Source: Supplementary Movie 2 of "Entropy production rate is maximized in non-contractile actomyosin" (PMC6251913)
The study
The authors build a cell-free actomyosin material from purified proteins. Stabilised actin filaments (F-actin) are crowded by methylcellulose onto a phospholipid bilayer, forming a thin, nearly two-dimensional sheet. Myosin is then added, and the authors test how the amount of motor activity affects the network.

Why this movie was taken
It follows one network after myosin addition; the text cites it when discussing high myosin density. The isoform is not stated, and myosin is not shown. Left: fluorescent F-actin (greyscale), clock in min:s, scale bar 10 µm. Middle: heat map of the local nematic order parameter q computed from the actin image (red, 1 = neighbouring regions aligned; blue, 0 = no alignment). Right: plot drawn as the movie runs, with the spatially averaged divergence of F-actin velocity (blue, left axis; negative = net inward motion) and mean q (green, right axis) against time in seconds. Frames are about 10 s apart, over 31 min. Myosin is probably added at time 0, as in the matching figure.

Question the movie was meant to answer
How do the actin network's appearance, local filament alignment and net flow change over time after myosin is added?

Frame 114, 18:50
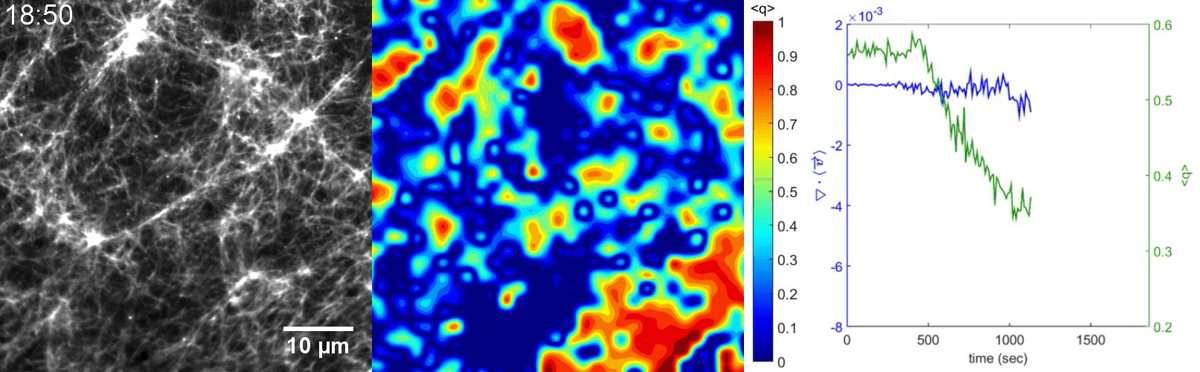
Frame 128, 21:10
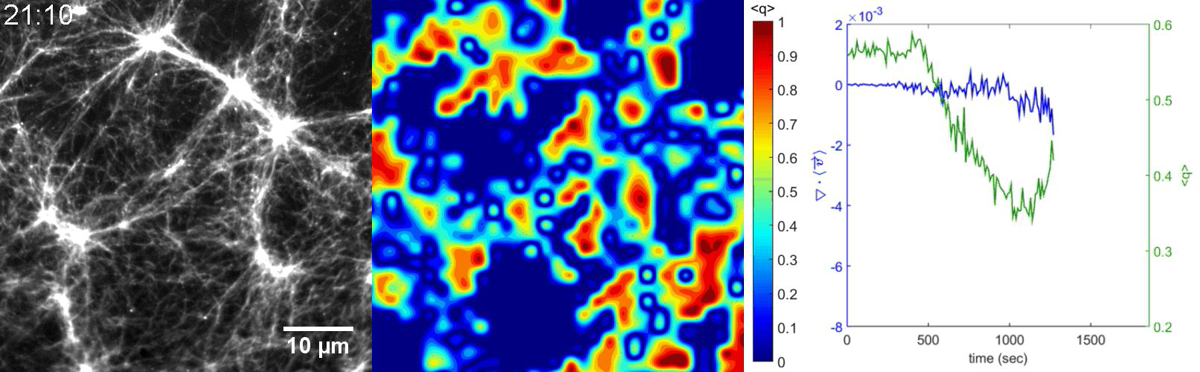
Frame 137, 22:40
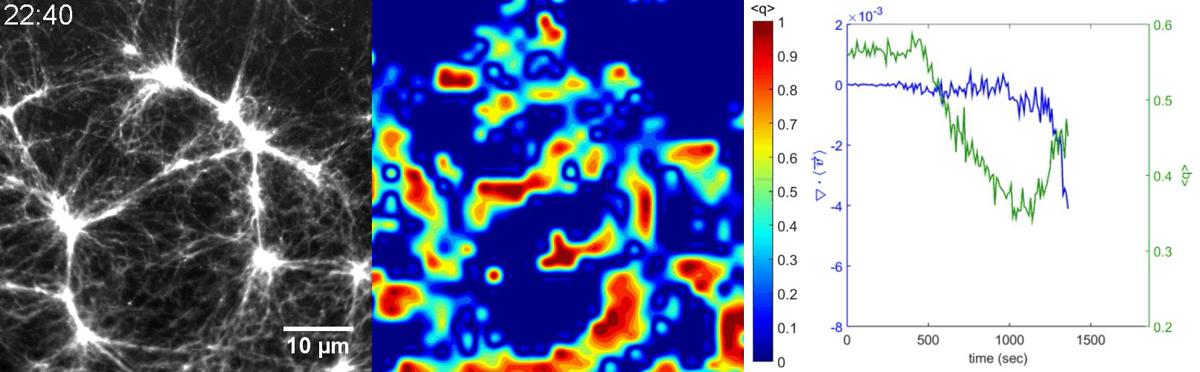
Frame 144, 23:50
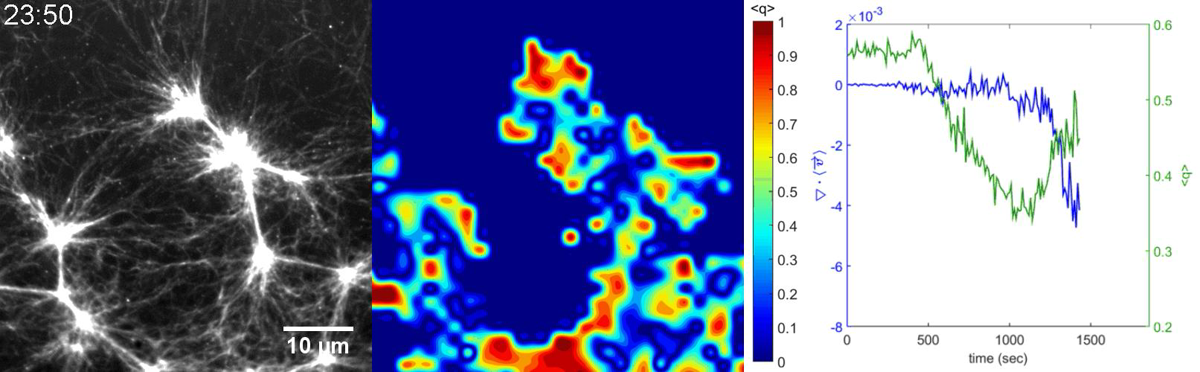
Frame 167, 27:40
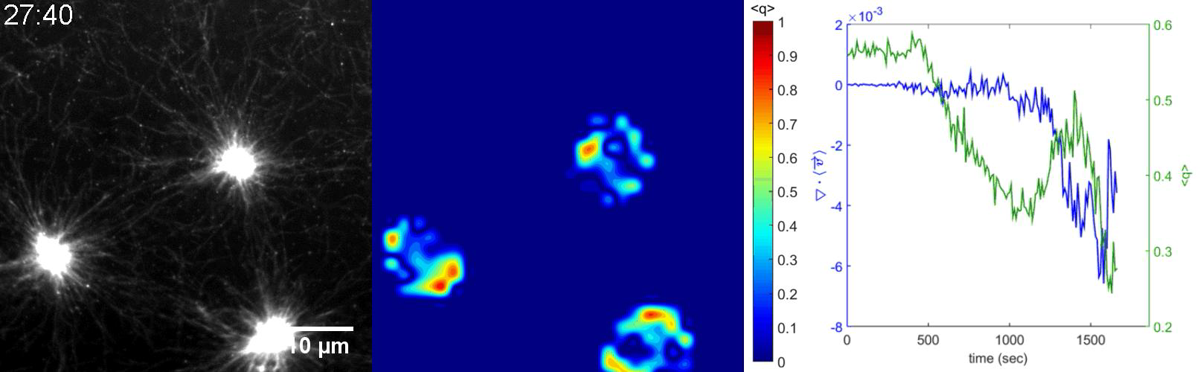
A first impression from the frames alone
Two nodes approach faster as the cable between them gets shorter. Seen: spacing goes from about 26 to 21 µm (18:50–21:10), 21 to 15 µm (to 22:40), 15 to 9 µm (to 23:50), and the nodes join by 25:10. This gives roughly 0.036, 0.067 and 0.086 µm/s, so the fractional shortening rate rises severalfold. Established: a cable of equal contractile units in series, shortening at a constant rate per length, should slow in absolute speed as it shortens. Inference: force per cable must be rising or resistance falling, for example through motor concentration in the cable, cable thickening, or clearing of the mesh that drags on the nodes.

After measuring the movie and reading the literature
Two actin clumps speed up once, then hold
In one cell-free actin-myosin sheet, two clumps began closing about three times faster as the whole sheet started to contract and then kept a nearly steady 0.08 µm/s over the last 19 µm, and pairs with no clear cable between them also sped up, so a shortening cable need not be the cause.

Tests that could not be run or came out against come first. Cause is untested: myosin and force are invisible, and no other opened movie contains collapsing nodes. My own first reading, that a newly taut cable switches on the fast approach, failed its control: pairs without a bright link speed up too (A-E at frame 128, C-E at 121), while E-K, already linked, starts late, at 131.

What is seen? The reader's distances hold. Nodes A and C go from 27.4 µm at frame 114 to 22.8 at 128, 15.7 at 137 and 5.0 at 150, and merge at 152. The rising speed does not hold as described. One change at frame 125 (interval 124-126, all four tracker settings) takes the speed from about 0.028 to 0.078 µm/s. Afterwards, while the spacing falls fivefold, the halves differ little: 0.077-0.080 then 0.082-0.084. A straight line fits better than an exponential (0.33 against 1.03 µm). Against this, a template tracker gives 0.069 then 0.084, and over frames 128-142 an exponential is slightly better. A weak late rise cannot be excluded. The severalfold rise per unit length is mostly what steady speed over a shrinking gap means.

A-C is also two segments, with node B between. A-B shortens first, slows to about 0.02 µm/s while B-C collapses, then closes. The reader's point that equal units at one fixed rate do not describe this pair is right, but the pair was not one cable.

The best reading is a network-wide onset. Eight of eight tracked pairs are faster after their best break (frames 118-135), though they share nodes, and field convergence grows over the same period. Steadiness is not general: two of five pairs show it (A-C, E-K), two speed up (C-E, C-D) and one slows (D-L); C-D even re-extends. Mesh clearing and outside pulls may contribute. Thickening after 126 is not seen, but saturation limits that test.

The source paper plots average divergence and shows asters joined by cables (Fig. 2), with no pair speeds in the parts read; Supplementary Fig. 3a could not be opened. Nearest prior work already has lag then linear strain (PMC5007339) and local rates rising with densification (PMC5067607). What remains is a pair-level trace in one network, so the interest is low.

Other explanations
1) Cable-specific reeling-in (15%): for, A-B brightens and narrows (2.6 to 1.4 µm, frames 114-126) as A-C speeds up, and closure is then steady; against, uncabled pairs speed up and E-K starts late although already linked. 2) Falling resistance as mesh clears (15%): for, median unsaturated intensity falls 61 to 36 (frames 114-150) and A's lab-frame axial speed rises 0.036 to 0.10 µm/s; against, clearing continues after 126 with little change in A-C closing speed. Bleaching is not separated. 3) Outside pulls and tug-of-war (10%): for, C moves toward A then stops and drifts slightly away, C-D re-extends; against, these alter A's own speed more than the A-C closing speed. 4) Rising cable force by thickening or motor gathering (5% after 126): width falls to about 0.9 µm and integrated excess peaks at 129 then drops; against this test, saturation hides mass. 5) Tracking artefact: excluded for the break (4 of 4 settings), not for the final windows with touching saturated nodes, nor for A-B at frame 143, where B's label collapses onto C.

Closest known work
Nearest: PMC5007339 (opened), same group and assay family: after a lag, strain is about linear in time to a plateau, and boundary velocity scales with activated size. Same: lag, then steady shortening. Differs: light-activated patches. PMC5067607 (opened): delayed maximal velocity, local contraction rates rising with densification, small clusters fusing into few. Differs: patterned 3D gels. PMC9618044 (opened): hierarchical merging of myosin aggregates in isolated yeast rings. PMC3388086 (opened): superdiffusive, stop-and-go clusters and fusion. The matched passages of these gave no pair spacing-versus-time law. Left as new: only a node-pair trace in one network.

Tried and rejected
Cable formation as the trigger: came out against in the uncabled-pair control. Constant fractional shortening for A-C over 126-150: rejected (1.03 against 0.33), but not over 128-142. Continuous acceleration from 114: beaten by a single break (rms 0.60 for the quadratic from 114; 0.36 for the break from 108). A second break at 115 improves rms only from 0.36 to 0.31. Thickening: not seen, limited by saturation. Regional mesh beyond A and C: both fall, no discrimination. My divergence measure is smaller than the movie's plotted curve late on and unreliable after about 142. E-K early tracking jumps at 124-126 in three of four settings, so E-K is used only from 126 on.

